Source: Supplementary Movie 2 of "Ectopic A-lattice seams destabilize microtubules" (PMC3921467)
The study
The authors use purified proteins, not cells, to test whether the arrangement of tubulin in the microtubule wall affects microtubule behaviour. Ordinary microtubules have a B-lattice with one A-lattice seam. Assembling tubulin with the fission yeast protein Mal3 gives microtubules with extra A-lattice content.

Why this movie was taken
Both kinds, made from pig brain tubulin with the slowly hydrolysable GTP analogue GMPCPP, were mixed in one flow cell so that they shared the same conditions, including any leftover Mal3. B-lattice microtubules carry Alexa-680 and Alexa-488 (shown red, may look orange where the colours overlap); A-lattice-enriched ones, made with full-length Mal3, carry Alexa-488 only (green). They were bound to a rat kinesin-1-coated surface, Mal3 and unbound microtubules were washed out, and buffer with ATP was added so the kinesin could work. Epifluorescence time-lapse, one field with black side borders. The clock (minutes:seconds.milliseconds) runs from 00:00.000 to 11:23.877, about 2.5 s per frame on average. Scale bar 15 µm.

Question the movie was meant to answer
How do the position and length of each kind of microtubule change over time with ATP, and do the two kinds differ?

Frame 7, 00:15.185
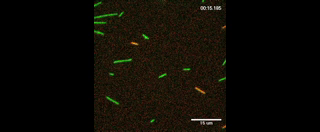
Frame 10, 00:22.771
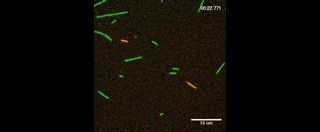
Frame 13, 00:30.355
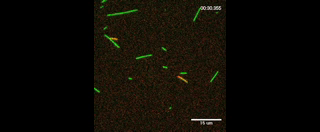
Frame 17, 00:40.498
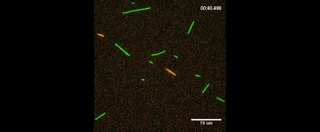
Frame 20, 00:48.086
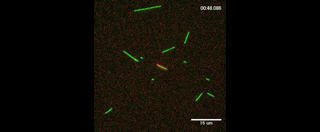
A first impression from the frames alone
Tubulin is lost mainly from the trailing, presumed plus end. Fronts keep pace with B-lattice microtubules while rears travel further: about 24 against 27.6 µm between 01:15 and 01:51, and about 38 against 41 µm between 04:38 and 05:36. That is about 0.08 to 0.15 µm lost per µm glided. Kinesin-1 is known to move toward plus ends, so motors at the rear may carry off weakly held dimers, or that end may simply be less stable. GMPCPP lattices normally lose tubulin very slowly, so this rate is unexpected. The asymmetry is visible; the mechanism is inferred.

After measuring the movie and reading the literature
Gliding A-lattice-enriched microtubules shorten mostly from the rear
In this one movie, microtubules built with full-length Mal3 lose roughly 70% of their shed tubulin from the trailing end as kinesin moves them, but in the paper's sister movie, made with a Mal3 fragment, fast shrinkage is at the leading end in 8 of 11 filaments, so the pattern is not general and its cause is untested.

Kinesin-1 fixed to glass walks toward a microtubule's plus end, so a gliding filament should lead with its minus end. The first reader saw A-lattice-enriched filaments shorten mainly at the trailing end.

Untested first: polarity is unmarked and there is no ATP control, so neither plus-end identity nor motor pulling can be tested here. The one other gliding movie goes against a general rule.

What is seen: in 21 green tracks (about 19 filaments) the front moved at 0.675 and the rear at 0.733 µm/s. In 11 B-lattice tracks both ends moved at 0.676-0.679. Rear exceeded front by more than 0.02 µm/s in 18 of 21 green tracks and in none of 11 B tracks. Kymographs agree.

That proves shortening, not which end. If green filaments glide as B does, the rear share is 97%; with the paper's 4.7% faster gliding it is 41%. Uneven labelling inside filaments gives a direct reference. In seven green tracks with usable marks, marks approach the front at 0.004-0.036 µm/s, against 0.001±0.009 in seven B tracks (p=0.003). The rear share exceeds half in seven of seven and pools to 71% (63-80%). So the front loses tubulin too, which the reader missed. Contrary measurements: two of the seven are weak, one dips below half at some settings, and two slowly shortening tracks outside the test show front loss as large as or larger than their whole shortening, one of them beside the clock.

In Supplementary Movie 1, made with Mal3-N143, filaments hold their length and then suddenly shrink. In 8 of 11 the leading end recedes, in 2 the rear, in 1 both; the front accounts for 13.8 of 17.4 µm. Fig. 2b marks the leading edge in three of five kymographs.

The paper sums both ends for these filaments, plots Mal3FL kymographs without a split (Fig. 2c), and reports plus faster than minus shrinkage only for GDP filaments (Fig. 6 and Table 3). Plus-end disassembly on gliding kinesin is known for capped GDP filaments (PMC7611741), and wear at filament ends is described in PMC5175155.

Best reading: in Mal3FL filaments tubulin leaves faster at the trailing, presumed plus end once ATP loosens the clamp, without need for pulling (about 50%). Motor removal and uneven lattice at the two ends remain open. The high overall rate is the paper's main result. What is new is a modest measured split in one movie, and its reversal in another preparation. Polarity-marked filaments of both kinds, with ATP titrated, would decide.

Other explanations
1) Motors carry dimers off the trailing plus end (reader's idea). For: kinesin-1 walks there; wear of gliding filaments is known; ATP is needed to start loss of GMPCPP filaments, according to the paper. Against: 8 of 11 Movie 1 filaments lose tubulin fastest at the other end; A-lattice GDP filaments shrink faster at the plus end without ATP. Not testable here. 20%.
2) The ends differ in lattice make-up (more A-lattice at one end, depending on how the filament was assembled) rather than in polarity alone. For: abrupt switches at either end in Movie 1 and Fig. 2b, difference between constructs. Against: consistent rear bias in Mal3FL (7 of 7 with marks). 22%.
3) Reference error, with equal or front-dominated loss. For: 4.7% faster A gliding gives rear share 0.41; tracks 11 and 18. Against: marks, pooled rear share 0.63-0.80. 7%.
4) Bleaching, threshold, drift or focus. Relative ends, flat B controls and straight kymograph edges. About 1%.

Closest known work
Nearest: PMC3921467 (source, opened): same filaments, summed rate and kymographs; plus > minus stated for GDP filaments. PMC7611741 (opened): on gliding kinesin-1 most capped GDP filaments disassembled from the plus end, while GMPCPP filaments stayed unchanged over 15 min; differs in lattice. PMC5175155 (opened): filament splitting starting at the leading end; describes end wear citing Dumont 2015 (not opened). PMC10945504 (opened): GMPCPP plus-end on-rate twice the minus-end at equal critical concentration; by inference a twofold faster plus-end off-rate. LEFT AS NEW: only the measured end-by-end split for gliding GMPCPP Mal3FL filaments, and its reversal in Mal3-N143.

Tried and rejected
Smoothed path length biased short-track speeds low and was replaced by 4-frame displacements. B speed as sole reference was rejected as under-determined. Marks in short filaments were unusable (tracks 0, 2, 3, 10). My first split (65-80%, fewer filaments and settings) was re-tested in a check with nine settings, seven A and seven B tracks. Whole-track averages in Movie 1 hid the fast phase and were replaced by two-phase fits. Loss per distance against per time could not be separated because gliding speed hardly varies. The immobile green spot (frames 109-167) was excluded.

